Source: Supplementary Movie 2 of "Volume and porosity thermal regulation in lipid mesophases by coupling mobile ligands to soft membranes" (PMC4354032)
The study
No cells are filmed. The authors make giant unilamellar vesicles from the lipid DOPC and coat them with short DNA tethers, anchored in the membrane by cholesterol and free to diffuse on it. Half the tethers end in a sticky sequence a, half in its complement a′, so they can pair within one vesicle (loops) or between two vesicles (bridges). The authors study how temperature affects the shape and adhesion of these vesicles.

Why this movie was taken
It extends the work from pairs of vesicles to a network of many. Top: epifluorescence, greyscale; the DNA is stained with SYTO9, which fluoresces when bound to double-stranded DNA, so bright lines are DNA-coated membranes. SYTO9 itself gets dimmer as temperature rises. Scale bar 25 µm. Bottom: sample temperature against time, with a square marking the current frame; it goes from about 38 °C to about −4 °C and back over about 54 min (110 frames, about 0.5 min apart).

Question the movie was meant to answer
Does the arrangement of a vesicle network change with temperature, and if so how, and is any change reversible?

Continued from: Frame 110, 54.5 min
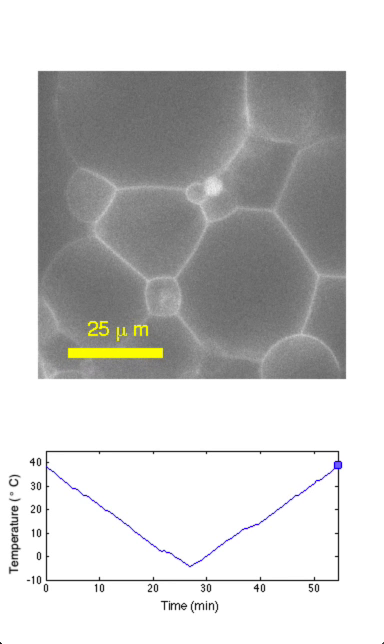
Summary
The vesicles balance two things: DNA bridges between a and a′ tethers pull neighbouring membranes together, while membrane area relative to enclosed volume limits how far they can flatten. At 0 min (38 °C) they form a foam with long, flat walls and sharp corners. On cooling, lipid bilayers are known to lose area faster than the enclosed water loses volume (PMC11043355). The upper vesicle rounds up from about 3.5 min and by 8 min (25 °C) is a sphere 28.9 µm across. It then keeps that outline while cooling another 14 °C, so its membrane is probably stretched. Between 16.5 and 17 min (about 10 °C) it slackens in one step into a flat-walled polygon, most likely through a brief pore that released water. Further cooling rounds it again, and by 21.5 min (2 °C) the vesicles are near-spheres joined by short SYTO9-bright patches. Resolved patches persist through the coldest point (27 min, −4 °C). On warming, contacts spread again from about 31–32 min, growth pauses when warming slows, and the foam is nearly closed by 48 min. Most vesicles that vanish and reappear do so through focus changes.

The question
Yes, the arrangement changes with temperature, and the packing is largely reversible. A closely packed foam (0 min) becomes loosely packed, adhesive near-spheres (21.5–30 min), then a foam again (38–54.5 min), with the main neighbours in the same relative places. Shape is reversible only once the sudden slackening has occurred: at about 5 °C the upper vesicle's contacts match within about 1 µm on cooling (20 min) and warming (32.5 min). At 13 °C, however, it was a taut circle on cooling (15.5 min) and a polygon with a 13% smaller section on warming (38 min), and it ends 8% smaller in section than it began. The view is a single plane with changing focus, and there is one cycle. The mechanism is inferred. Contacts shrinking on cooling oppose what stronger DNA pairing alone would do and fit membrane contraction, but volume and bridge number were not measured.

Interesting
1. *A sudden release of tension* (16.5–17 min). The upper vesicle's diameter as a near-sphere falls from 28.9 µm before to about 28 µm at 30.5 min, which would mean about 8% less volume. At a few tenths of a percent per degree, cooling from 25 to 10 °C would strain the membrane by about 4%, so bursting and resealing is plausible; large cooled vesicles are known to do this (PMC11043355). Fairly confident that the vesicle slackened, less so that a pore did it. The upper-right neighbour may have done the same out of view, since its wall bulges at 14 min and is straight at 38 min. Test with fast imaging and an encapsulated dye, and with slower cooling, which should give water time to leave and prevent the event.

2. *Bright contacts, dim free membrane.* The upper vesicle's contacts rise from about three times as bright as its free membrane at 10.5 min to about ten times at 21.5 min, and fall again on warming. Two overlapping membranes give only twofold, so tethers probably crowd into the shrinking patches. The pair movie of the same study shows the same trend, and the pair with non-complementary DNA has no comparable bright patch. Fairly confident, although widefield haze makes the ratios approximate. Test with fluorophore-labelled tethers normalised to a lipid dye, plus FRET between a and a′ tethers on different vesicles.

3. *Neighbours are remembered.* The main vesicles keep their partners through the cycle, so small surviving patches may act as seeds that re-form the same walls. Fairly confident in this plane; crowding could also hold neighbours in place. Test by repeating cycles with confocal stacks, comparing weaker sticky ends and dilute clusters.

